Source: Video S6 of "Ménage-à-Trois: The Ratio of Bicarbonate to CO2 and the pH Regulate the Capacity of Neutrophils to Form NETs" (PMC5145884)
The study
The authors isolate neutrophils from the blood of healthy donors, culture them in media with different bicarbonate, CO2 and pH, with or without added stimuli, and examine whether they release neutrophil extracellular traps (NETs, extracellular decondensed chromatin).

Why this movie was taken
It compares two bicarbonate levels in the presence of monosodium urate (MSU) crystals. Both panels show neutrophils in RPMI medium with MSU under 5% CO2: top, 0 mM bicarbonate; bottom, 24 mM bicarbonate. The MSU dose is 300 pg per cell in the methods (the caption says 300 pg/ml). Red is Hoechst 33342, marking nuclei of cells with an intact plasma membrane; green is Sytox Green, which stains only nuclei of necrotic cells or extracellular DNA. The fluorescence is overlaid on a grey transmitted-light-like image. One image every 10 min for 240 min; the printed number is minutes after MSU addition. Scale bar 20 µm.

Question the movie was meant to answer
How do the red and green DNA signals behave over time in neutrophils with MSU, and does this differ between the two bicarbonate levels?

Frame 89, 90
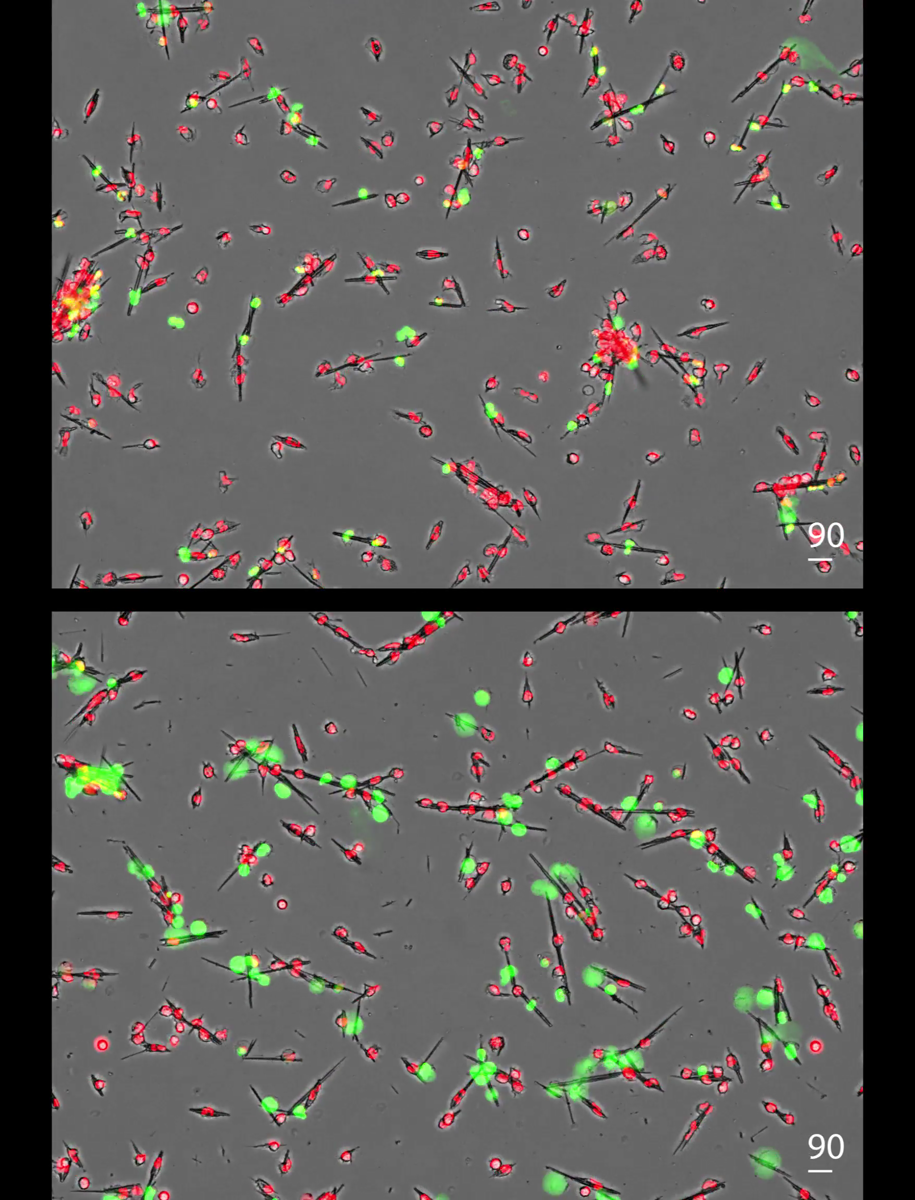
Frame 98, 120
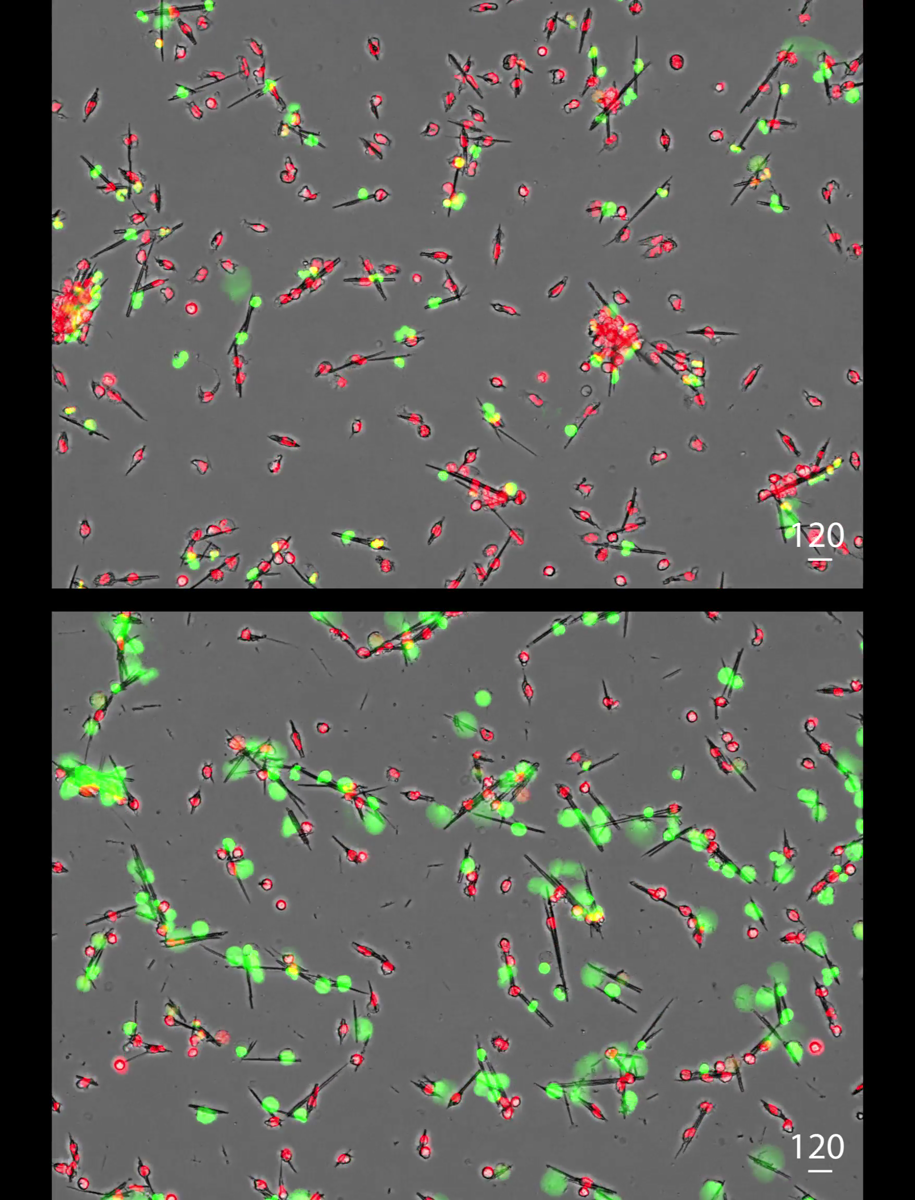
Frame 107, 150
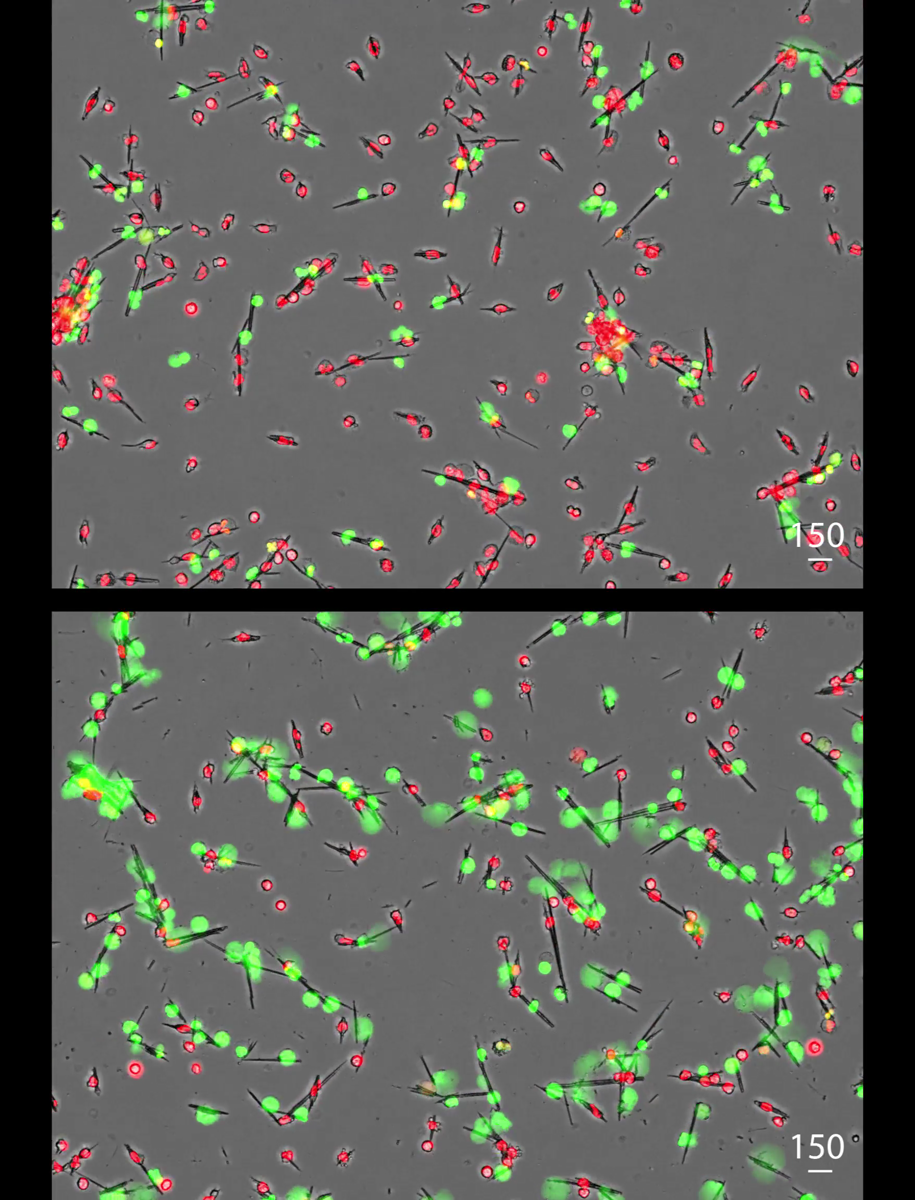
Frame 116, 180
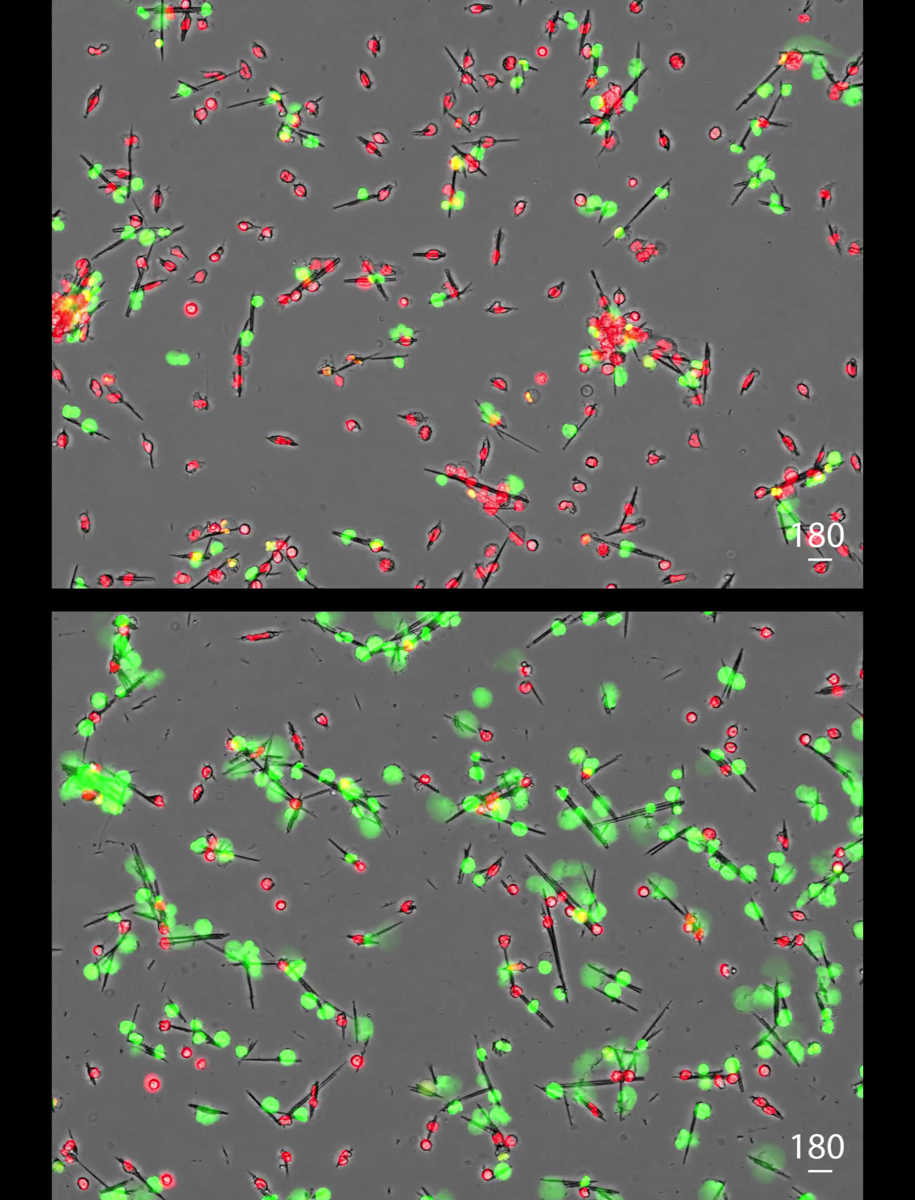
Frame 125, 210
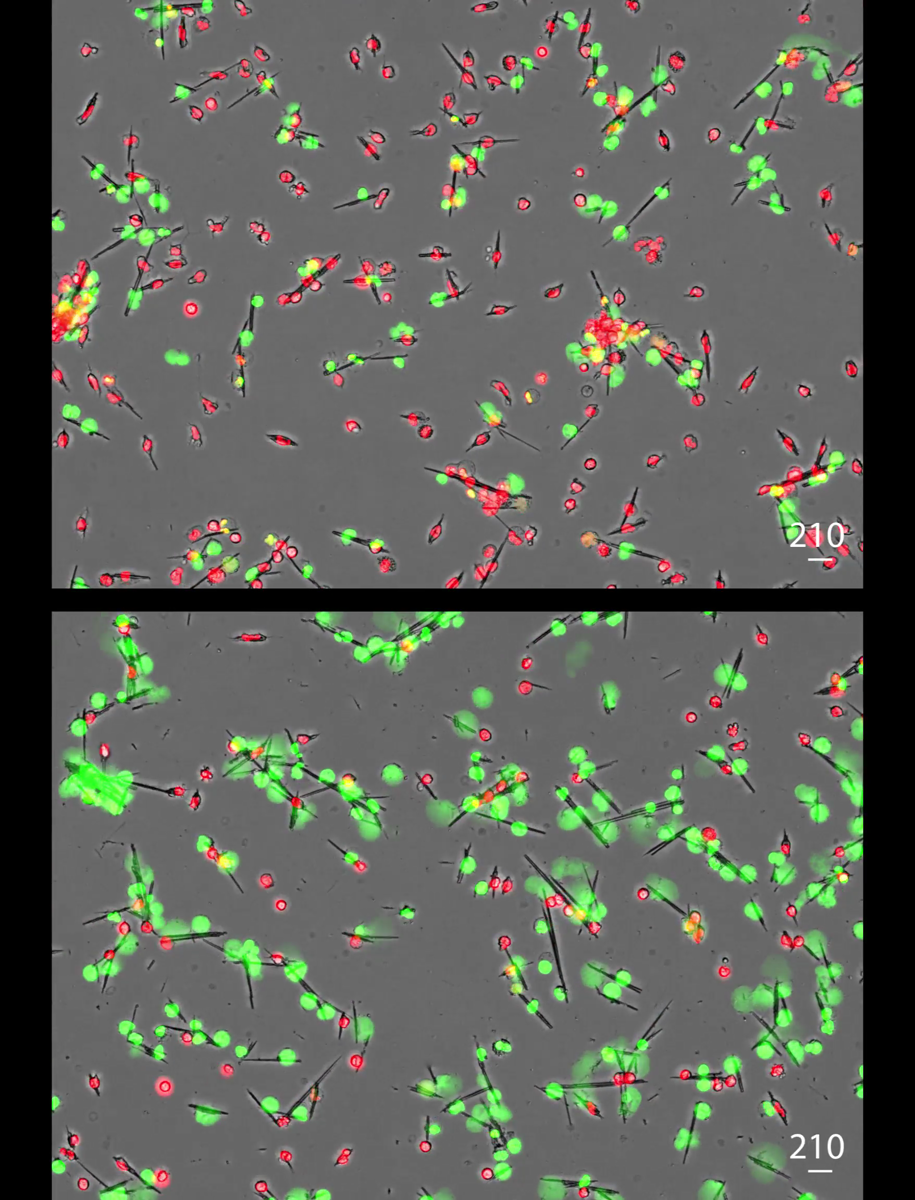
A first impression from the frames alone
Chromatin fills the cell before or just as the membrane becomes permeable to Sytox. Seen: several cells change from a compact Hoechst-stained nucleus to pale, cell-wide DNA that still largely excludes Sytox or stains weakly with both dyes, then become Sytox-positive globes of similar or greater width. Known: in PMA-induced NET formation, chromatin swells inside the cell before rupture. Inference: at least some MSU deaths with bicarbonate follow this order rather than rupture first and passive swelling after. Most new deaths without bicarbonate start compact, but one there also spreads first, so bicarbonate may shift the mix of routes rather than switch one on.

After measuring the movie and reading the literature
A few urate-treated neutrophils spread DNA before dye entry
In a few neutrophils given urate crystals, the DNA pales and spreads inside the cell while a leak-sensing dye is still nearly absent, but images every 10 minutes cannot prove that the membrane was still sealed.

The decisive test, imaging at 30-60 s with a membrane marker, cannot be run on this movie, and the measurable substitute, doubling of nuclear area before Sytox entry, was not met in any clean cell: the best grew 1.3-1.4 times and already had weak Sytox.

NETosis is known to swell chromatin inside the cell before rupture. The first reader proposed that some neutrophils dying on urate crystals with bicarbonate follow that order. The appearance is there. Some cells go from a compact red nucleus to a pale disc as wide as the cell, then to a green globe. After colour correction I count 3 of 60 isolated bicarbonate deaths as secure pale cells with Sytox near noise, and 8 of 60 by eye. Several others, including the named cell low in the field, already carry Sytox when pale. The accurate wording is therefore 'before in a few, just as in several'.

The tests disagree about meaning. For chromatin-first: the cell outline remains visible around the pale DNA, and the 15 wide, weakly stained cells held 0.34 of their later total Sytox at onset, against 0.59 in the other 45 (p=0.002). Against: those 15 were chosen partly for weak dye; by 10 min later the difference was gone (p=0.11); and with a rule based only on green area the difference reversed, 0.82 in wide and 0.41 in narrow onsets. Slow loading is not a signature of spreading.

Video 1, every 30 s with bicarbonate alone, also warns against the reading. In 10 of 10 cells Hoechst dimmed and phase contrast fell at least 30 s before PI was detectable, and none had grown above 1.2 times by then. A pale, dye-free nucleus can thus follow lysis. Three of 8 DIDS-treated cells in Video 5 grew 1.3-1.6 times by that point, with contrast already lost. The longer pale stage in S6 still tips me to chromatin-first for the few secure cells, at about 55%; leak-first is about 35%.

The first reader's note that the wide onset also occurs without bicarbonate is seen in 2 of 25 cells. A shift in the mix of routes is only a trend (15 of 60, p=0.084, one field each). Cause and molecular route are untested.

The source paper shows bulk Sytox values and stills in Figure 8 and does not report this order in what I read. The same dye sequence is already described with other stimuli, and MSU NETs have been filmed with these dyes. At most this is a small new case of a known kind.

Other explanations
1. Leak or rupture first, passive swelling after, with the pale frame caught before the dye has loaded (about 35%). For: in 10 of 10 Video 1 cells Hoechst had dimmed to 0.59-0.88 of baseline and phase contrast had fallen to 0.39-0.73 at 30 s before detectable PI; area was 0.81-1.19 of baseline then, and rose to 1.2-1.7 five minutes later in 8 of 10. So pale and dye-free does not prove an intact membrane. Against: that window is about a minute, whereas some S6 cells stay pale or half-loaded for 10-60 min; but medium, dye and stimulus differ.

2. Defocus, flattening or crowding (about 10% for the secure cells, much more for loosely flagged ones). For: 15 of 17 broad pale objects in the no-bicarbonate panel did not become green in place within 30 min. Against: sharp outline and one-way change to a globe in the secure cells.

3. Loss of Hoechst through competition or quenching by Sytox. Likely contributes once green rises; cannot explain pale cells with Sytox at noise.

4. Crystal necroptosis: a cause, not an order; untested here, reported for MSU-exposed neutrophils in PMC5670218.

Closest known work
Nearest: PMC10285529 (opened; Trapalyzer 2023). Same Hoechst/Sytox Green pair and the same appearance: larger dim cloudy cells without Sytox, then cloudy cells with variable Sytox read as gradual permeabilisation. Stimuli in the passages read were E. coli and peroxynitrite. What remains new is only the same appearance in a few MSU-exposed cells.

PMC6138659 (opened; Neubert 2018): chromatin fills the cell before membrane rupture with PMA, LPS and ionophore; better imaging; no MSU in the passages read.
PMC5529471 (opened): MSU, Hoechst and Sytox Green live imaging; NETs from 30-60 min; no pre-Sytox chromatin spread in the passages read.
PMC5670218 (opened): MSU necrosis with decondensation and membrane rupture on electron microscopy; no order in the passages read.
PMC7132277 could not be opened. PMC10418979 and PMC5329032 seen only in search results.

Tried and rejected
- My earlier claim that slow Sytox loading marks the spread cells: selection was partly circular; with a brightness-free rule the difference reversed, and in integrated signal it lasted only one frame. Dropped as main evidence.
- Forward detectors in checks missed known cells, so their null results do not count.
- The relaxed detector also flags flattened cells; half-maximum detection before onset misses cell (732,1065) and flags clusters.
- Fixed-threshold areas contaminated by neighbours.
- Early onsets (before clock 50) and moving cells left out, so the counts cover 85 isolated events only.

